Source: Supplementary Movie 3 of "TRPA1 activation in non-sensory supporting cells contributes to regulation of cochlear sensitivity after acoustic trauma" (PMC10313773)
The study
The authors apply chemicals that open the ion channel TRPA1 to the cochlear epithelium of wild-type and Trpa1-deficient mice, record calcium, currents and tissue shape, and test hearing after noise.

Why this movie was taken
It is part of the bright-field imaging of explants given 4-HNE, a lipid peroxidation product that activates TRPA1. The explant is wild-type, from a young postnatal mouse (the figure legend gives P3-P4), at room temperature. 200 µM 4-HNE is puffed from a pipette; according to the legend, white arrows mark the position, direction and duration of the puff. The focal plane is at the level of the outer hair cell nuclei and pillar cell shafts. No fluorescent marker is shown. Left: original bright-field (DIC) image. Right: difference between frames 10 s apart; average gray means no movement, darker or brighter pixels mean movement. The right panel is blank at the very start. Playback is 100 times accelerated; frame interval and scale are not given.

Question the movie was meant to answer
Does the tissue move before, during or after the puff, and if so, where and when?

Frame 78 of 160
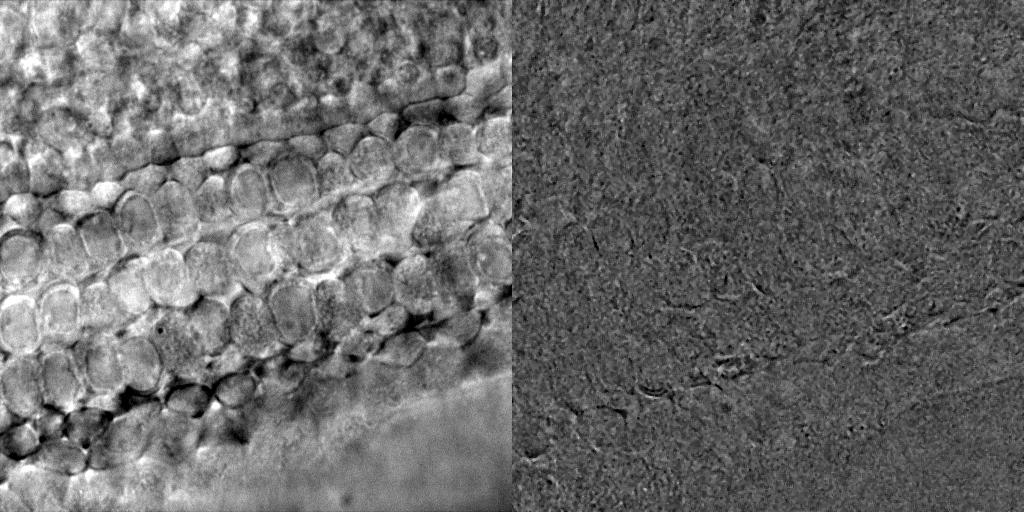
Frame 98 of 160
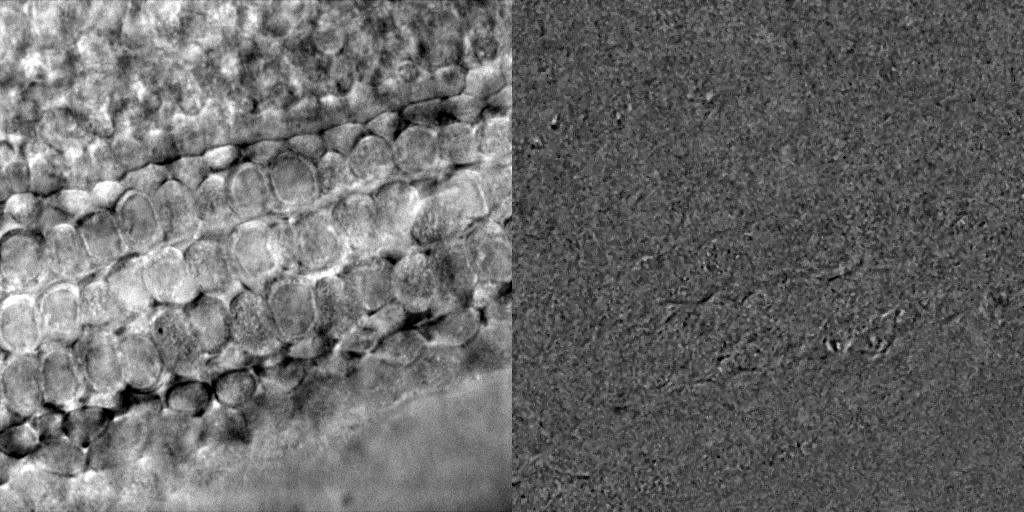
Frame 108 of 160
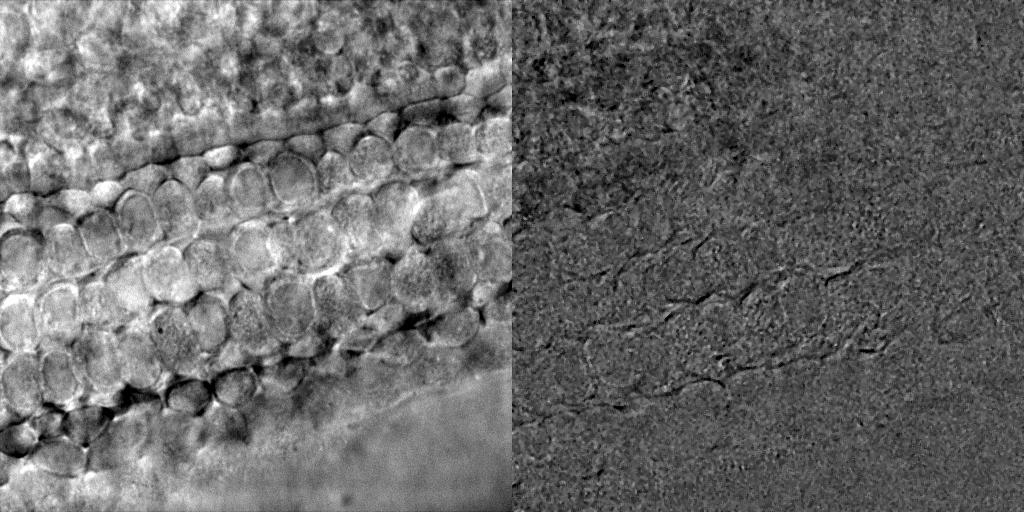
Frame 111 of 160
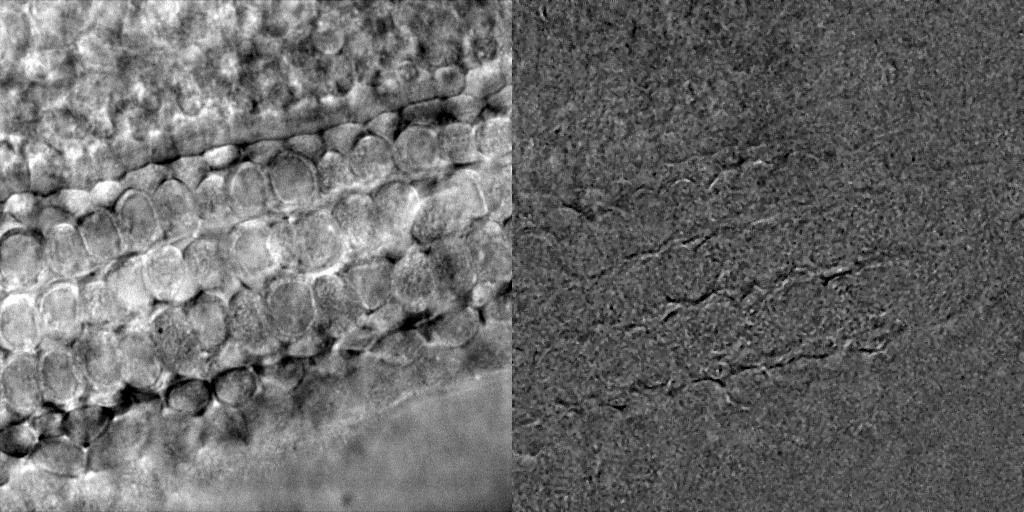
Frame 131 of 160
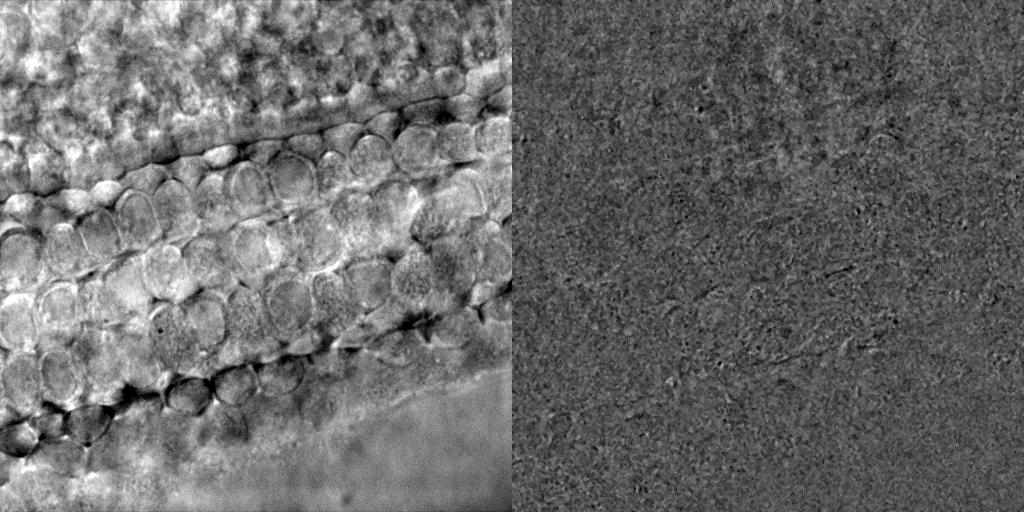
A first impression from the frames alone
Outer rows respond more strongly than the first row to a medial event. Seen: at 108 to 110 a dark patch covers Kölliker's organ at one end of the field, while the strongest edges lie along the second and third row boundaries and the Hensen's cell border. First-row crescents become clear only at 110 to 111. Inference: a passive pull from the medial side should weaken with distance, so this order suggests a signal reaching outer supporting cells, or a distal region already primed by 4-HNE. Caveat: the outer rows were already creeping medially, and boundary contrast differs between rows.

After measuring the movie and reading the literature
Outer-row bias mostly reflects tissue already creeping
In one newborn mouse cochlea, an event on the inner side shifts all rows of outer hair cells by roughly a tenth of a micrometre; the outer rows look stronger in the movie mainly because they were already sliding that way.

What could not be tested comes first: this is one event in one explant, no other movie holds a comparable event, and no blocker or raw Ca2+ trace was available. Cause and mechanism are untested.

About 200 s after the 4-HNE puff began, a dark patch sweeps Kölliker's organ from the left. The first reader noticed that boundaries around rows 2 and 3 and at Hensen's cells light up most, and that first-row crescents come later. In the difference panel this is correct.

It probably says little about the event. The panel shows everything that moved in 10 s. Beforehand the tissue was still sliding medially after its excursion during the puff, and the slide was graded: none at the pillars, 3.4 nm per frame in row 1, 8.4 in row 2, 13.6 in row 3. Uncorrected, row 3 moves farther than row 1 in 8 of 8 strips across the field. Corrected with seven different creep models, it does so in 1 to 4 of 8, and the mean difference lies between -30 and +12 nm. An edge-only calculation leaves 26-34 nm per 10 s at all four boundaries. Row 3 starts later than row 1 in 6 of 8 strips and earlier in 2.

Three results go against me. Placebo extrapolations miss by up to 66 nm outside the puff, so an outer excess of a few tens of nanometres could hide. The pillar/row 1 edge still peaks one or two frames after the outer edges. Row 2 exceeds row 1 in 3 or 4 of 8 strips, a tie rather than a first-row lead. The supported statement is narrow: most of the visible gradient is creep, and no outer-row bias is demonstrated.

A flat step would fit a stiff block pulled from its medial side. It would also fit a fast wave through Deiters' cells, known to take about 1.7 s, less than one frame. Whether the event is spontaneous or relayed from Hensen's cells is open, since the paper documents relayed waves after 4-HNE (Fig. 5a, Supplementary Fig. 4). The event at f78-84 looks similarly flat; the pre-puff event falls off laterally, but Kölliker's organ then moves the other way, so it is no clean control for priming.

The source appears to show this event in Fig. 6a (264 s) and plots it in Fig. 6b, with the outer-hair-cell region highest. It warns about spontaneous contractions and calls its measure semi-quantitative, and does not compare rows. Verdict: an ordinary event whose row difference is mainly a display effect of ongoing creep.

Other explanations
1) Active signal to outer supporting cells, about 0.15. FOR: the step does not clearly fall with distance; the pillar/row 1 edge peaks late; GER waves reach Deiters' cells in 1.67 s (PMC6484507), below one frame; the source shows Ca2+ rises in Deiters' cells after repeated puffs (Fig. 5c-f). AGAINST: no larger step, and row 3 starts later than row 1 in 6/8 columns; the 264 s Ca2+ panel shows no visible rise in the OHC band, but fura-2 loading there may be poor, so this is weak.
2) Region primed by 4-HNE, about 0.07. FOR: the pre-puff event (f19-28) falls off laterally (row 1 96, row 2 63, row 3 49, DC/He 79 nm) while f78-84 and f108 are flatter. AGAINST: 1 pre-puff event only, with KO moving medially instead of laterally.
3) Contrast alone: unlikely. Gradients are similar (8.4-10.2); a uniform shift gives nearly equal difference SD at row 1/2, 2/3 and 3/He (6.7, 7.2, 7.1).
4) Rigid stage drift: unlikely for the radial step, since KO appears to move laterally while rows move medially; a shared wobble of about 50 nm exists along the rows, and the KO signal could be partly focus or scatter.

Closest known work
Nearest: PMC10313773 (source, opened in passages and figures): same event imaged and plotted as difference SD; rows and creep not separated.
PMC6484507 (opened in passages): GER Ca2+ waves spread to Deiters' cells with a 1.67+-0.55 s delay; Ca2+ and currents, no movement in the passages read.
PMC7015667 (opened in passages): P2RY1-driven shrinkage of inner supporting cells seen with 5 s difference movies; no OHC row displacement in the passages read.
PMC11695946 (opened in passages): in vivo Ca2+ waves; no tissue displacement in the passages returned.
PMC8871368: abstract only.
Left as new: only the measurement that creep accounts for most of the apparent row gradient in this one event.

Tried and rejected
Contrast as sole cause. Rigid drift. Reference frame, smoothing and seven creep models: none restores a clear outer excess. Placebo creep fits: did not validate precision better than tens of nm, so the claim was narrowed. Movie 4 as replicate. Inner-border band: too noisy by column (SE 13-17 nm).

